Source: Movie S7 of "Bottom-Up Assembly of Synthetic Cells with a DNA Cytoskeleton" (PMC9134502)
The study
The authors build artificial cytoskeletons from DNA tiles that polymerise into micrometre-long filaments, enclose them in giant unilamellar lipid vesicles (GUVs) as cell-like compartments, and test how the filaments can be controlled and what they do there. There are no living cells.

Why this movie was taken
It is the comparison for vesicles whose filaments are tied to the inner membrane by cholesterol-tagged DNA. Here the GUV contains single-tile (st) DNA filaments without that cholesterol linker. The GUV was deflated osmotically, which gives it excess membrane area; in the linked experiments the osmolarity was 600 mOsm outside and 300 mOsm inside, with 1 µM filaments, and the same values are likely but not stated here. Confocal microscopy. In the paper's figures the membrane is labelled with Atto488-DOPE (green) and the filaments with Cy3 (orange); which channels this movie shows, its layout, time step and scale are not stated. The file begins and ends on a title card.

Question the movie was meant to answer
How do the shape and outline of a deflated GUV behave over time when the DNA filaments inside are not linked to its membrane?

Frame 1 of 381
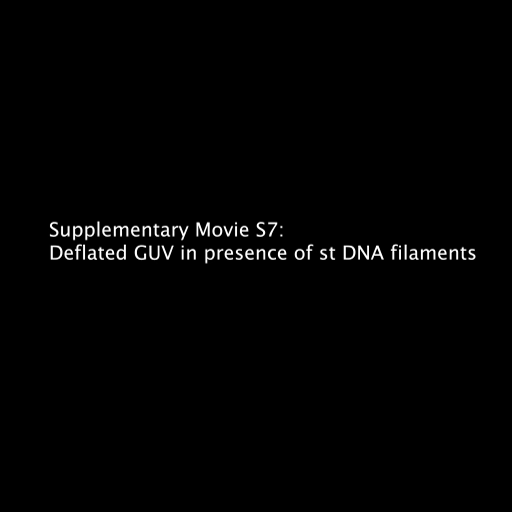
The system is a giant unilamellar vesicle, a single lipid bilayer enclosing filaments assembled from single-tile DNA: short strands that hybridise through sticky ends into stiff, micrometre-long polymers. Nothing in it is alive, and no motor or fuel is described, so any movement should come from thermal agitation, flow or residual osmotic exchange.

Deflation sets up the test. A hyperosmotic bath draws water out through the bilayer, while the membrane area stays almost constant, so the vesicle is left with more membrane than a sphere of its volume needs. In other deflated vesicles this slack lowers tension and lets thermal energy bend the fluid bilayer into visible undulations, against only its small bending rigidity. Filaments tied to the inner leaflet by cholesterol-tagged DNA could act as a cortex that stiffens the membrane or holds it in a deformed shape. Here that link is missing, so the filaments should be free in the lumen and touch the membrane only by collision or crowding. I would expect a soft, fluctuating outline, but that is a prediction.

The vesicle's present state cannot be judged: this frame is only the title card, which names a deflated GUV with st DNA filaments and shows neither membrane nor filaments.

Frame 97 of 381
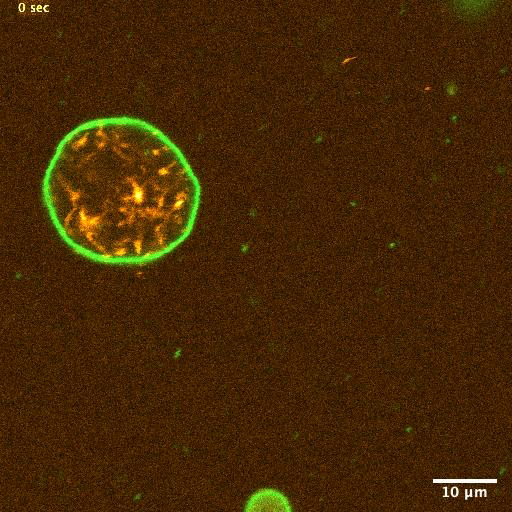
The vesicle already carries some slack: its bilayer, reported by what is presumably Atto488-DOPE, departs from a circle, with a flattened flank meeting a blunt corner. A tense membrane would round up, so this fits low tension after water loss. The section is only moderately deformed, about 24 by 22 µm, so further excess area could lie outside this plane, or deflation may be modest. At 0 s, one snapshot cannot separate a passing undulation from a fixed shape.

The DNA filaments (presumably Cy3) lie through the lumen as short strands and brighter clumps, some reaching the membrane, but without forming a continuous layer under it. That is what a missing cholesterol link should give. The clumps are probably bundled or entangled filaments. Deflation is not needed to make them, because the round vesicle in the study's Movie S1 also holds a branched cluster of single-tile filaments. Contact alone does not show that filaments push out the corner. A few filament pieces outside were probably never encapsulated or were released from other vesicles.

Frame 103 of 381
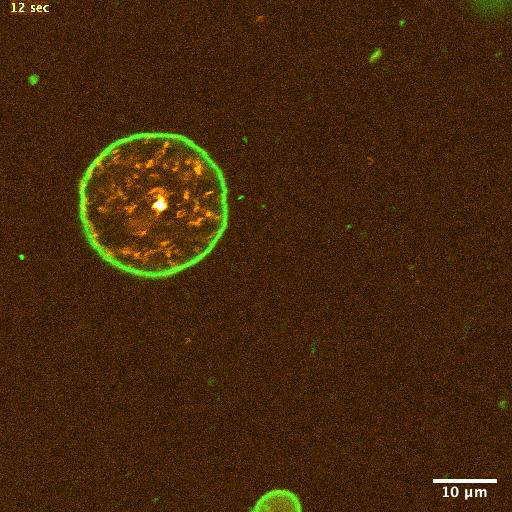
The slack bilayer is undulating, and the corner seen at 0 s was passing rather than fixed. Two timescales overlap. The vesicle slowly loses its elongation in this plane: its long and short diameters differ by about 2 µm at 0 s but by about 1 µm at 12 s. Meanwhile flats and blunt corners come and go within one 2 to 3 s step, and the outline looks almost square at 10 s before becoming nearly circular. Thermal bending of a low-tension membrane this large would behave so, since water drag should make the longest waves relax over seconds to tens of seconds and shorter ones faster. Flow may add to it: the vesicle drifts about 5.5 µm while its smaller neighbour shifts less in the same direction, so stage drift alone does not explain the motion.

The filaments rearrange between nearly all time points and still form no continuous layer under the bilayer, as expected of unanchored polymers diffusing in the lumen. One clump moves along with the vesicle but lags it, slipping from almost 3 µm ahead of its centre to about 1 µm ahead, as an untethered body could. It looks brighter and more compact; it may be an entangled aggregate that is tightening, or simply coming into focus. Corners form without a consistent filament contact, so I see no evidence that filaments push them out.

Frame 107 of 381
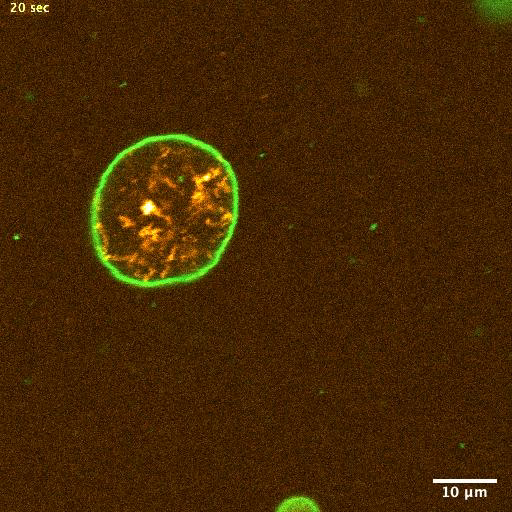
The bilayer keeps bending without settling into a shape, and its long axis changes direction within seconds. The vesicle pushes out a blunt point on one flank at 15 s and stretches to about 24 by 22 µm. By 17 s that point has gone, the outline is rounder and a kink has appeared elsewhere. At 20 s the vesicle is elongated again along an axis turned by about 50 degrees, with one flank flattened to slightly concave. Locally inward bending needs slack membrane, so this strengthens the case for low tension.

Filaments touch the membrane near the 17 s kink and at one blunt corner, but most of the lumen behind the 15 s point is clear. Pushing by filaments is therefore possible in places but not needed in general.

The bright clump goes on slipping backward inside the drifting vesicle, crossing from about 1 µm ahead of its centre at 12 s to about 2.5 µm behind it at 20 s, as an untethered body could. Its persistence favours a real aggregate. Other filaments gather into coarser patches and leave emptier lumen, perhaps through entanglement or internal flow, though filaments moving through the focal plane could also produce this.

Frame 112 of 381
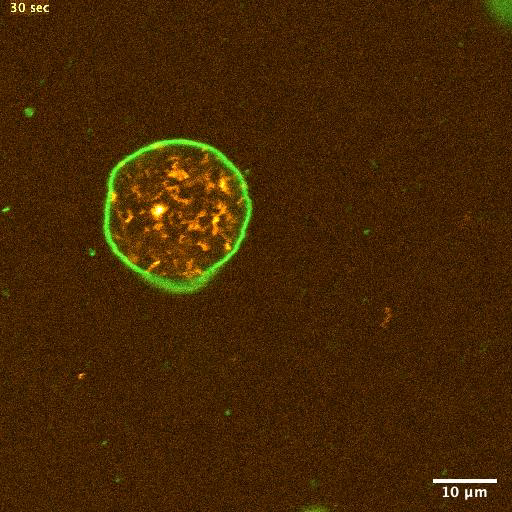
The slack bilayer is now bending out of the imaging plane as well as within it. At 25 s one flank dips slightly inward; by 27 s a blunt point has risen on the flank, and by 30 s it has largely relaxed while a broad bulge, about 10 µm wide, has formed elsewhere. The bulge's membrane is a wide, diffuse band, as expected if it slopes through the optical section, so some excess area does lie outside a single plane. The irregular, reversing changes still fit thermal undulation, probably with some help from flow: this vesicle and its neighbours drift roughly together by about 2 µm.

Filaments reach the bulge's base but leave its outer part nearly empty, so they need not be pushing it out. The coarse patches of 20 s have given way to more evenly spread short strands, which argues against progressive entanglement. The large clump dims and lengthens at 25 s, then brightens again, so its earlier apparent tightening was probably a change of focus or orientation.

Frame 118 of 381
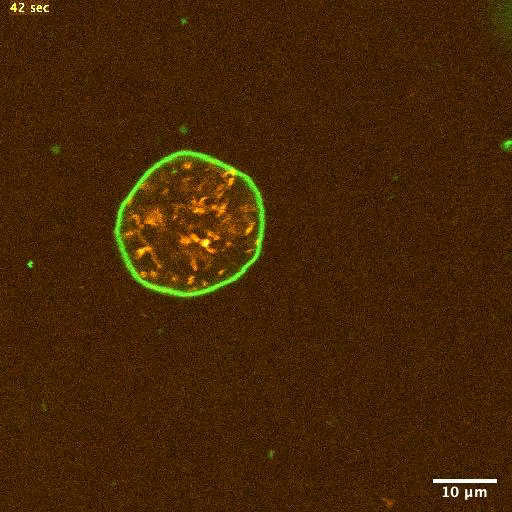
The bilayer keeps exchanging one shallow deformation for another, and none of them is held. The broad bulge is already collapsing by 32 s, leaving only a sloped band of membrane. At 35 s the vesicle is longer along one axis (about 24 by 22 µm), with a side flank flat to slightly dented. It is nearly round at 37 s, then polygonal at 42 s, with blunt corners joined by flatter stretches. Another diffuse membrane patch appears near the old bulge at 40 s and is gone by 42 s. This reversibility still fits thermal bending of slack membrane, with water drag setting the pace.

The filaments line up into a branched band across the lumen at 37 s, but by 40 s it has broken into separate strands. They therefore probably form no lasting gel. At 42 s a cluster touches one corner while others have little filament behind them, so pushing is again not required.

The bright clump is missing from 32 s, so its persistence is weaker evidence for a stable aggregate than I suggested; it may have left focus or loosened.

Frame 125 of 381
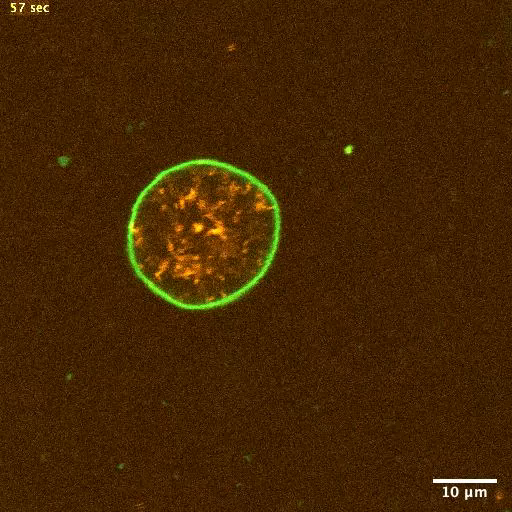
The slack bilayer now keeps one direction of stretch while its smaller features come and go. At 45 s a blunt corner sits beside a flat to faintly dented flank, and by 47 s the corner has smoothed away and the vesicle is clearly elongated, about 23.5 by 21 µm. The elongation eases at 50 to 52 s, strengthens again at 55 s and eases once more at 57 s, but its long axis stays within about 20 degrees of the one it had at 42 s. An axis that outlives the corners fits thermal bending, because the longest wave meets the most drag for its small restoring force; flow could also hold it, and the vesicle is drifting only slowly here. The section stays about 22 to 23 µm in mean diameter, giving no sign of further large water loss or swelling.

The filaments gather into a chain against a flattened flank at 47 s, but that contact is gone by 50 s. A cluster under the membrane at 52 s disperses just as quickly, so these look like encounters rather than attachment. A branched cluster near the centre remains recognisable from 50 to 52 s, suggesting that entanglements or bundles can last a few seconds without forming a permanent network.

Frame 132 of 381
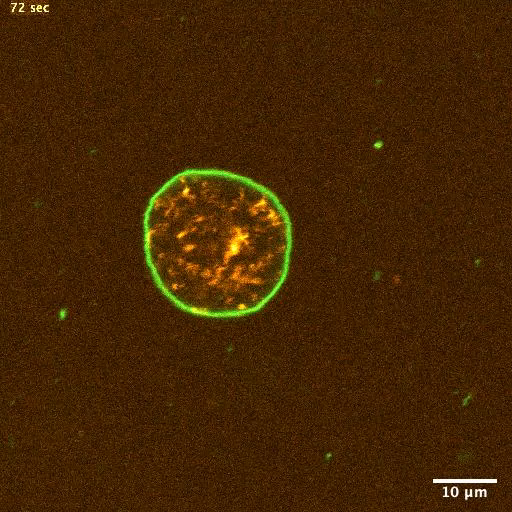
The slack bilayer gives up the axis it had kept and returns to shifting, weakly elongated shapes, so that direction was not fixed in the vesicle. By 60 s the long axis has turned by about 30 degrees, and by 72 s it has turned further. Smaller features stay as lively as before. The vesicle bulges on one flank at 62 s, with a shallow dent beside it and a wavy stretch of membrane below. By 65 s it is almost round, by 67 s it has flats and corners, and by 70 s a blunt point juts out beside a flattened flank. That point has mostly relaxed at 72 s, when another corner has appeared. The section stays near 22 to 23 µm across, which fits redistribution of existing slack, not ongoing deflation.

Filament contact again fails to predict shape: a cluster touching the flank at 60 s lies close to the dent at 62 s, whereas the 70 s point does have a bright filament at its tip. Filaments could help shape that point, or simply drift into it. Near the centre, filaments form a branched cluster about 5 µm long at 72 s, either by entangling or by entering the focal plane.

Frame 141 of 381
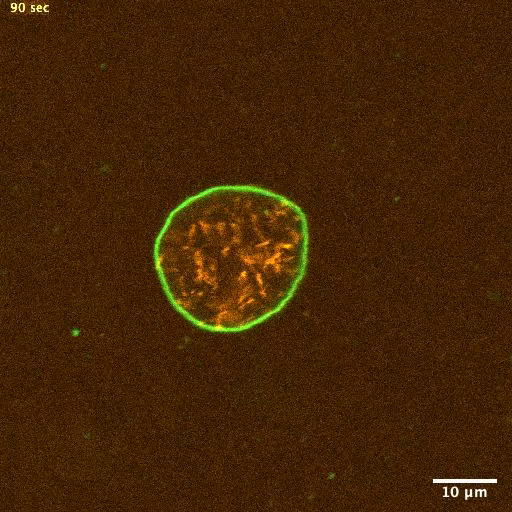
The slack bilayer stretches further than before, and this stretch comes and goes along roughly one axis. The vesicle's long and short diameters differ by more than 3 µm at 75, 80 and 82 s, when it reaches about 25 by 21 µm. In between, at 77 s, it is polygonal and less elongated, and at 85 s it is rounder, yet from 75 to 87 s the long axis wanders only about 20 degrees either side of its mean before turning away at 90 s. A slow, long-wavelength undulation could do this. Shorter features still pass within a step: a corner beside a shallow dent and a wavy opposite flank at 87 s have given way by 90 s to a different corner. The lumen behind the 87 s corner is nearly empty of filaments, again favouring membrane fluctuation over filament pushing.

The filaments show their most extended structure so far: at 82 s a star-shaped cluster has arms spanning roughly 10 µm. By 85 s its core is blurred and the arms are no longer recognisable; by 90 s separate strands dominate. Entangled or bundled filaments may thus connect briefly across the lumen, or turn out of focus as a unit. Either way, short corners and dents keep changing around them, consistent with filaments that are not coupled to the membrane.

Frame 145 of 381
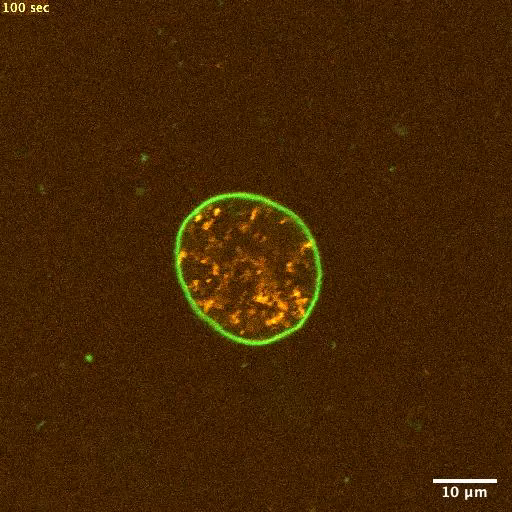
The slack bilayer shows shape changes on two timescales here: short features vanish within one step, while a broader stretch builds over several seconds. By 92 s the vesicle has a blunt point and a shallow dent on another flank, and by 95 s both have largely smoothed out. One flank is then flattened from 95 to 100 s as the vesicle lengthens obliquely, ending with that flank faintly dented. This fits thermal bending, since water drag lets long waves relax more slowly than short ones, though flow may contribute.

A looped filament cluster lies beside the 92 s dent, where the membrane bends toward it, so outward pushing cannot explain that shape. At 100 s filaments crowd near a blunt corner, where they could contribute or simply have gathered. The filaments alternate between compact spots (92 and 100 s) and longer strands (97 s), probably by tilting and crossing the focal plane rather than by repeatedly breaking and regrowing.

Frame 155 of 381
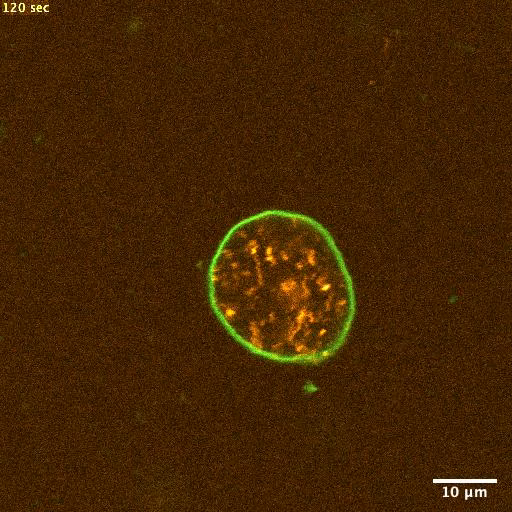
The vesicle now keeps the oblique stretch that built up by 100 s: through 102 to 120 s its long axis stays within about 20 degrees of one direction, and its long and short diameters differ by 2 to 3 µm, for example about 24 by 21 µm at 112 and 120 s. Finer shape still turns over on top of it. A corner and a flat flank at 102 s give way to two flattened flanks at 110 s and a smoother outline at 112 s; one flank is nearly straight at 115 s, and a different one is flattened at 120 s. Diffuse membrane at 105 s, and again elsewhere at 115 and 120 s, suggests the bilayer also slopes through the optical section. The quick features fit thermal bending. The lasting stretch could be a very slow undulation, a resting shape with excess area, or an effect of flow, since the vesicle drifts faster now, at about 0.3 µm/s and within about 20 degrees of its long axis.

A long filament or thin bundle, about 6 to 9 µm, seems to persist near the centre from 102 to 112 s; the bent strand at 115 s may be the same one. Its straightness fits a stiff DNA polymer lying in the focal plane. A hazy patch beside it from 110 s becomes brighter and more compact by 120 s, probably an aggregate nearing focus. Neither visibly braces the stretched outline, although filaments touch the membrane in places.

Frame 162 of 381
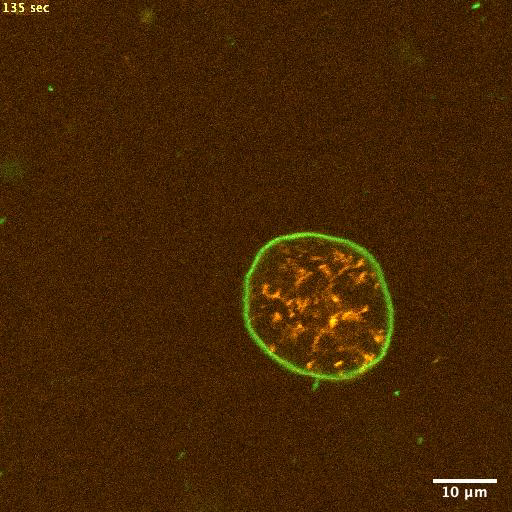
The slack bilayer makes one of its clearest inward bends so far, then loses it within a single step, while the vesicle keeps its oblique stretch. The stretch weakens at 125 s, when the outline is roundest, and grows again without changing direction by more than about 20 degrees. At 130 s the vesicle has a sharp corner ending a flat stretch, and at 132 s that corner has smoothed while a short notch indents the flank and the vesicle lengthens to about 25 by 21 µm. By 135 s the notch is gone but most of the elongation remains. A dent that reverses so fast argues against a fixed buckle and fits low tension, with thermal bending and perhaps flow.

The nearest bright filaments lie about 3 to 4 µm behind the 130 s corner, so filaments need not be pushing it. A Y-shaped strand lies near the notch at 132 s, but nothing shows it pulling the membrane inward.

A small lipid-labelled body outside stays almost fixed while the vesicle drifts about 6 µm and comes alongside it. It is probably debris stuck to the chamber; a lipid tether is possible, but contact alone does not show one.

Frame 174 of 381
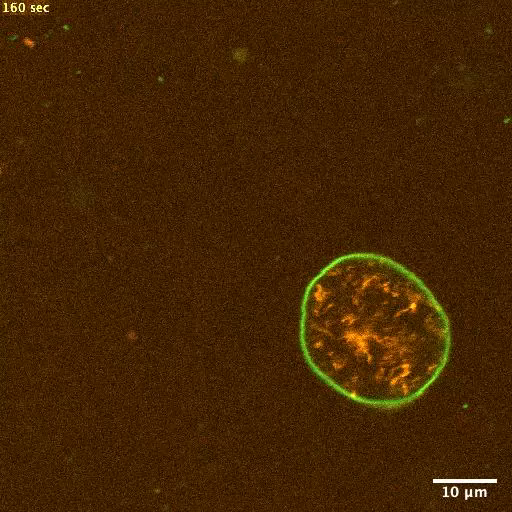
The vesicle does not lose its oblique stretch at any point here: from 137 to 160 s its long axis stays within about 10 degrees of one direction, while smaller corners and kinks come and go on top. It has kinks and a slightly indented flank at 137 s and blunt corners at 147 s, reaches about 25 by 21 µm at 152 s, eases to its roundest at 155 s and is about 24 by 21 µm at 160 s, with two opposite flanks flattened. The return to the same axis after 155 s suggests a resting elongation or a steady bias, although a long-wavelength undulation with very slow relaxation could also do it. Flow is one candidate, since the vesicle drifts about 9 µm in a direction some 20 to 25 degrees from its long axis.

A filament spot appears to stay at the same membrane site from 137 to 142 s, but is not distinct there by 147 s. Such contact can outlast a brief collision without being anchorage. Inside, separate strands give way to a star-shaped central cluster at 160 s, while the lumen still has no continuous cortex.

The lipid-labelled body touching the vesicle at 135 s is gone at 137 s, which weakens my reading that it was stuck to the chamber.

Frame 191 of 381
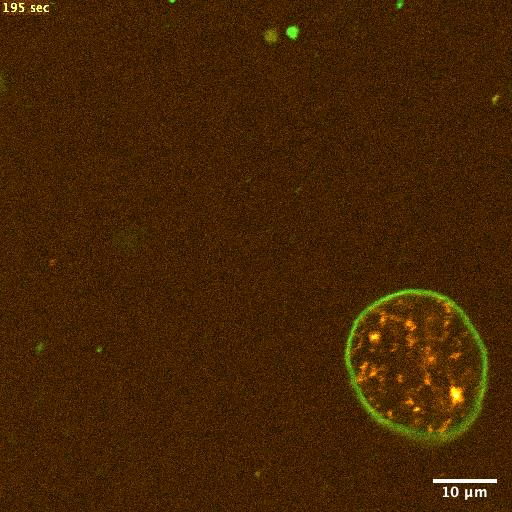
The vesicle reaches its strongest stretch of the recording, then largely loses it. At 165 to 167 s it is about 25 by 20.5 µm along the axis it has kept, and a pointed corner beside a flat stretch at 165 s smooths away within about one step. The corner's tip is nearly empty of filaments, so pushing is again not required. The elongation then declines until the vesicle is nearly unelongated at 187 s, with flats and corners, and it is partly regained along a similar axis by 195 s. The stretch was therefore long-lived but not locked in.

On the leading side of the drifting vesicle, the membrane broadens into a diffuse band at 172 s and more widely at 182 s, sharpens at 187 s, then broadens again by 195 s. A recurrent bulge or slope outside the section would explain this, so part of the lost elongation may have moved out of plane. Flow may favour that side, since the vesicle drifts about 8 µm roughly toward it, though a slow undulation could do the same.

The star-shaped cluster stays near the centre, hazy at 165 s, bright at 172 s and hazy again at 177 s, probably as it crosses focus. Another clump, hazy at 182 s, is compact by 187 s and then nears a flank. The membrane shows no lasting response to either.

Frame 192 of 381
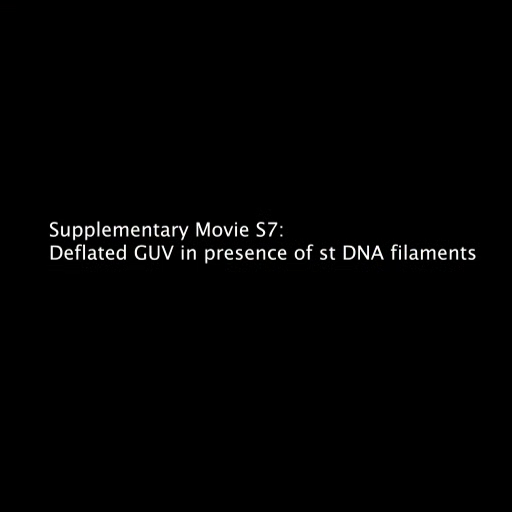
The recording gives way to the title card here, so this interval shows nothing new about the vesicle, and its last observed state is the one at 195 s. The bilayer had not rounded up by then: its section was still egg-shaped, about 24 by 20 µm, with one side sloping out of focus. Over 195 s the vesicle thus kept its slack. Its corners, dents and bulges were all brief, but the overall elongation was not: from 95 s to about 182 s it kept nearly the same long axis. The filaments stayed dispersed in the lumen as changing strands and clumps, without forming a continuous cortex.

This answers the movie's question for one vesicle: without the cholesterol link, the fine outline remains soft and reversible, most simply through thermal bending at low tension, while the long-lived stretch could be a slow undulation, a resting shape or a bias from flow. Two companion movies help. In Movie S6 a linked vesicle holds straight facets and sharp corners throughout its 11 s. In Movie S1 a vesicle of similar size with the same kind of free filaments stays circular, so free filaments alone need not deform a membrane without slack. Whether they alter fluctuations once it is slack needs a deflated vesicle without filaments.

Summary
The system is a lipid vesicle about 22 to 23 µm across enclosing stiff, thermally moving DNA filaments with no membrane linker. Osmotic water loss leaves excess bilayer, so tension is low and the membrane bends easily. Its outline changes on two timescales. Short features rarely last more than a step or two of 2 to 3 s: a broad bulge at 30 s is collapsing by 32 s, and a notch at 132 s is gone by 135 s. The overall elongation is slower. It is weak and changes direction over the first 40 s, keeps one axis from 40 to 57 s, lets it go, strengthens at 75 to 87 s, and from 95 s to about 182 s stays along nearly one axis, reaching about 25 by 20.5 µm at 165 to 167 s. It almost vanishes at 187 s and partly returns by 195 s. Thermal bending slowed by water drag explains the short features most simply; the lasting stretch may also need a resting shape or flow. The filaments meanwhile rearrange as strands, clumps and star-shaped clusters (82 s and 160 s), touching the membrane without forming a continuous cortex. The recording then returns to the title card, and the same sequence is replayed.

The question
With unlinked filaments inside, the fine outline stays soft: corners, flats, bulges and dents appear and vanish over seconds, while the vesicle's elongation can keep its direction for more than a minute. Once elongation is set aside, the outline's correlation with itself is about 0.3 after 2.5 s and below 0.1 after 12 s. Frame 112 (30 s) shows a bulge mostly empty of filaments, frame 132 (72 s) a rounder outline with blunt corners, and frame 162 (135 s) the oblique outline just after the notch vanished. Filament signal shows no layer under the membrane and rises toward the centre. The linked vesicle of Movie S6 behaves differently: its filament signal is concentrated at the membrane, and its faceted outline keeps a correlation near 0.9 over 10 s. It is only about 10 µm across, and free undulations should relax faster in a smaller vesicle, so its steadiness is unlikely to be mere slowness. The contrast supports the linker as what holds shape, but with one vesicle on each side. Whether free filaments alter fluctuations needs deflated, filament-free ones.

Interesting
First, the long-lived stretch. Its axis from 95 to 182 s lies about 20 degrees from the drift direction, and the leading side turns diffuse at 172, 182 and 195 s. Motion during the scan is far too slow to create the elongation. I am sure the stretch lasts, but not why: a slow undulation, a resting elongated shape or flow could each hold it. Compare immobilised vesicles with and without controlled flow, using tracer beads.

Second, the section looks only moderately deformed. If 600 mOsm outside and 300 mOsm inside applied and fully equilibrated, volume should roughly halve, leaving much more slack. The vesicle may be flattened out of plane, store membrane in unseen tubes or buds, or have deflated less. I am fairly sure of the mismatch, not its cause; z-stacks before and after deflation would measure volume and area. Some slack is certain: the filament-containing vesicle of Movie S1, of similar size, is circular to about 0.02 µm, against an elongation amplitude here of roughly half a micrometre.

Third, filaments form branched clusters, with arms spanning about 10 µm at 82 s and a straight strand apparently lasting 102 to 112 s. Deflation is not needed for this, because the round vesicle of Movie S1 also has a branched central cluster. Bundling or entanglement is therefore probably a property of the encapsulated filaments. Confidence is moderate, because focal changes could mimic assembly; fast volumetric imaging across DNA and salt conditions would test it.

